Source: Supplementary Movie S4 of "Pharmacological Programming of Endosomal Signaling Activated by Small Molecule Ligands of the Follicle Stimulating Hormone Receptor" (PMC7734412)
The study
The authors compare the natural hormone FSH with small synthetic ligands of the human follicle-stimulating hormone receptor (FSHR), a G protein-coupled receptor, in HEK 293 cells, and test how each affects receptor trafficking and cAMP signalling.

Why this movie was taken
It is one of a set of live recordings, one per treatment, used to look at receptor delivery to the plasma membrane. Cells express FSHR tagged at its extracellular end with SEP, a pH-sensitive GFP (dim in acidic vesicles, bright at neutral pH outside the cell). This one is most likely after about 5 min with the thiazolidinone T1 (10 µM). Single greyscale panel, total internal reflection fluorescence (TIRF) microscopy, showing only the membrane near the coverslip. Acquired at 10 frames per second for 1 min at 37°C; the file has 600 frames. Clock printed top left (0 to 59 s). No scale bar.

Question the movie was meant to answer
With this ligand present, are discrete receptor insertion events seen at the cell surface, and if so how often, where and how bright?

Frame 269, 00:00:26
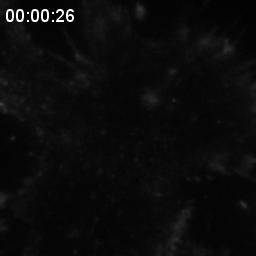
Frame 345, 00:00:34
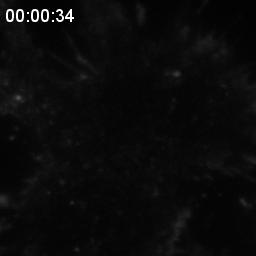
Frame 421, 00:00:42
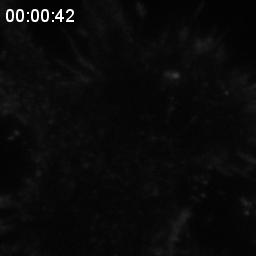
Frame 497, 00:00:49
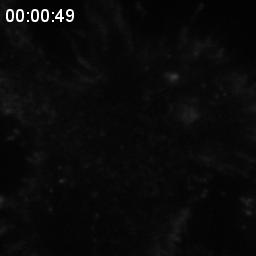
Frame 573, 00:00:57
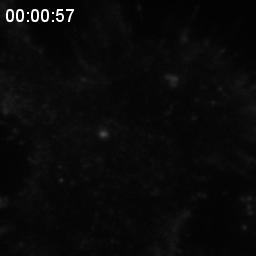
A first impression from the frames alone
A surface patch gains SEP-FSHR and keeps it while the rest of the footprint bleaches. A faint dot at about 24 s becomes a pair by 30 to 32 s. From 34 s it is the most persistent bright structure inside the footprint, and its shape changes from pair to bar to wedge. Holding brightness under illumination that dims its surroundings means it is resupplied, bleaches less, or sits in a changing optical field. It lies beside the repeated delivery zone, and a burst at about 3.5 s lit nearly the same place, so capture of newly inserted receptor in a clathrin plaque or other domain is possible. A ventral fold or a tightening contact is equally plausible.

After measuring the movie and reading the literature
Receptor-bright patch drifts inward; cause untested
In one cell, a patch about 1.5 micrometres long brightens for about 25 seconds after the membrane around it has bleached, and drifts inward as the nearby cell edge does; a membrane fold or tightening contact is the likeliest cause, but no membrane marker was imaged to test it.

The cause cannot be settled here, because no membrane, actin or clathrin channel was recorded. What is seen is one patch in one cell.

A faint dot appears at about 22 s, becomes a pair near 29-30 s, then a bar and a wedge. Its signal climbs from about zero to 3800 units by 44 s and stays near 3700. The surrounding membrane had already lost most of its signal by about 10 s. Three of three other bright structures dimmed over the same interval, so lamp or display changes do not explain it. A faint stationary structure lay just beside the site from the first frame.

The first reader did not report that the patch moves: about 12 px in 37 s, roughly 2 um/min by a scale inferred from Figure 3. A window elsewhere in the lamella moved inward at a similar speed, while the cell centre stayed still. A fold or tightening contact carried with the lamella fits this, and I put it at about 50%. The flow evidence is imperfect. Before the patch formed, the same columns showed almost no inward movement, and neighbouring columns do not slow smoothly. Co-movement is measured; jamming of flow into a fold is not.

Capture of delivered receptor was tested in part. During growth, 11 bursts within about 5 um were followed by a gain of 356 units, against 384 at random times (p=0.62). Simulation shows this would catch uptake within half a second, but has low power for uptake over several seconds. The 3 closest bursts were followed after 2-4.5 s by 697 units against 382 (p=0.08), which falls to 697 against 634 (p=0.33) once matched to the growth phase. Prompt capture is therefore unlikely and slow capture remains open. An early burst at nearly the same place had faded by about 6 s.

None of 5 other movies clearly repeats it. In video 8, 3 of 5 inspected sites are irregular interior patches that brighten slowly, so the phenomenon may not be unique. One cell per treatment says nothing about the ligand.

Figure 3, Figure 6, Supplementary Figure 4 and the supplementary tables count bursts or give assay values; none reports such a patch. Figure 3C's T1 burst matches this movie. The nearest known result is that membrane topography mimics clustering in TIRF (PMC11217499). What remains is a caution about one patch: lasting brightness here is not by itself evidence of receptor insertion.

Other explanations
(1) Capture of newly inserted receptor, ~15%. PROMPT capture (about half a second) is disfavoured: after 14 bursts within 45 px the gain is +153 against +222 at random times; restricted to the growth phase, n=11, 356 against 384, p=0.62, with simulated power 1.0 for 0.5 s uptake. SLOW capture is not excluded: power for 5 s uptake is only 0.28 and 0.68 in the two windows for those 11 bursts. Against my reading, the bursts within 20 px are followed at 2-4.5 s by 697 against 382 (n=3, p=0.08); matched to growth phase this is 697 against 634 (n=3, p=0.33). Also, 6 bursts within 45 px cluster at 41-43.3 s, late in the rise. The rise at 29-33.5 s has one faint burst within 30 px (30.7 s); the rise at 38-41 s has none between 36.6 and 41.1 s. A burst at 3.2 s at (168,78) decays from 2911 to 826 by 5 s and 496 by 6 s against a prior 550-630, so nothing lasting was kept then, before the patch existed. (2) Adhesion-linked or actin-anchored receptor cluster, ~15%: fits motion; untested. (3) Clathrin plaque, ~10%: long-lived, but this is larger, splits and drifts; no clathrin channel. (4) Docked near-neutral compartment, persistent fusion or macropinosome, ~8%: no abrupt onset, no loss in >15 s after peak. (5) Illumination, focus or codec artefact, ~2%.

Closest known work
Nearest: PMC11217499 (opened by keyword): membrane topography makes evenly spread proteins look clustered, and protrusions touching the coverslip can appear as clusters in TIRF; a membrane dye separates the cases. Differs: single-molecule data in HT29 cells. PMC4217495 (opened by keyword): SEP receptors stay clustered >4 s after some fusions, not due to bleaching. Differs: neurons, abrupt onset at insertion. PMC2731173 (opened by keyword): long-lived clathrin plaques. Differs: clathrin label, smaller. PMC11507850 and PMC5732320: abstracts only. Left as new: only the description of one growing, drifting SEP-FSHR patch; no such report appeared in my 7 searches.

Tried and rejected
Prompt stepwise delivery: no excess gain after bursts, tested with power for ~0.5 s uptake only. My earlier statement that the burst test had full power held only for prompt uptake and is withdrawn for slow uptake. The tracked trace of a check does not cover the 3.2 s burst; a fixed window was measured instead. Keyframe or repeated-frame artefact: none found. Lighting change: other structures dim. Kymograph track at 17-19 s: probably a separate burst at (160,62). Ligand effect: not testable, one cell per treatment.

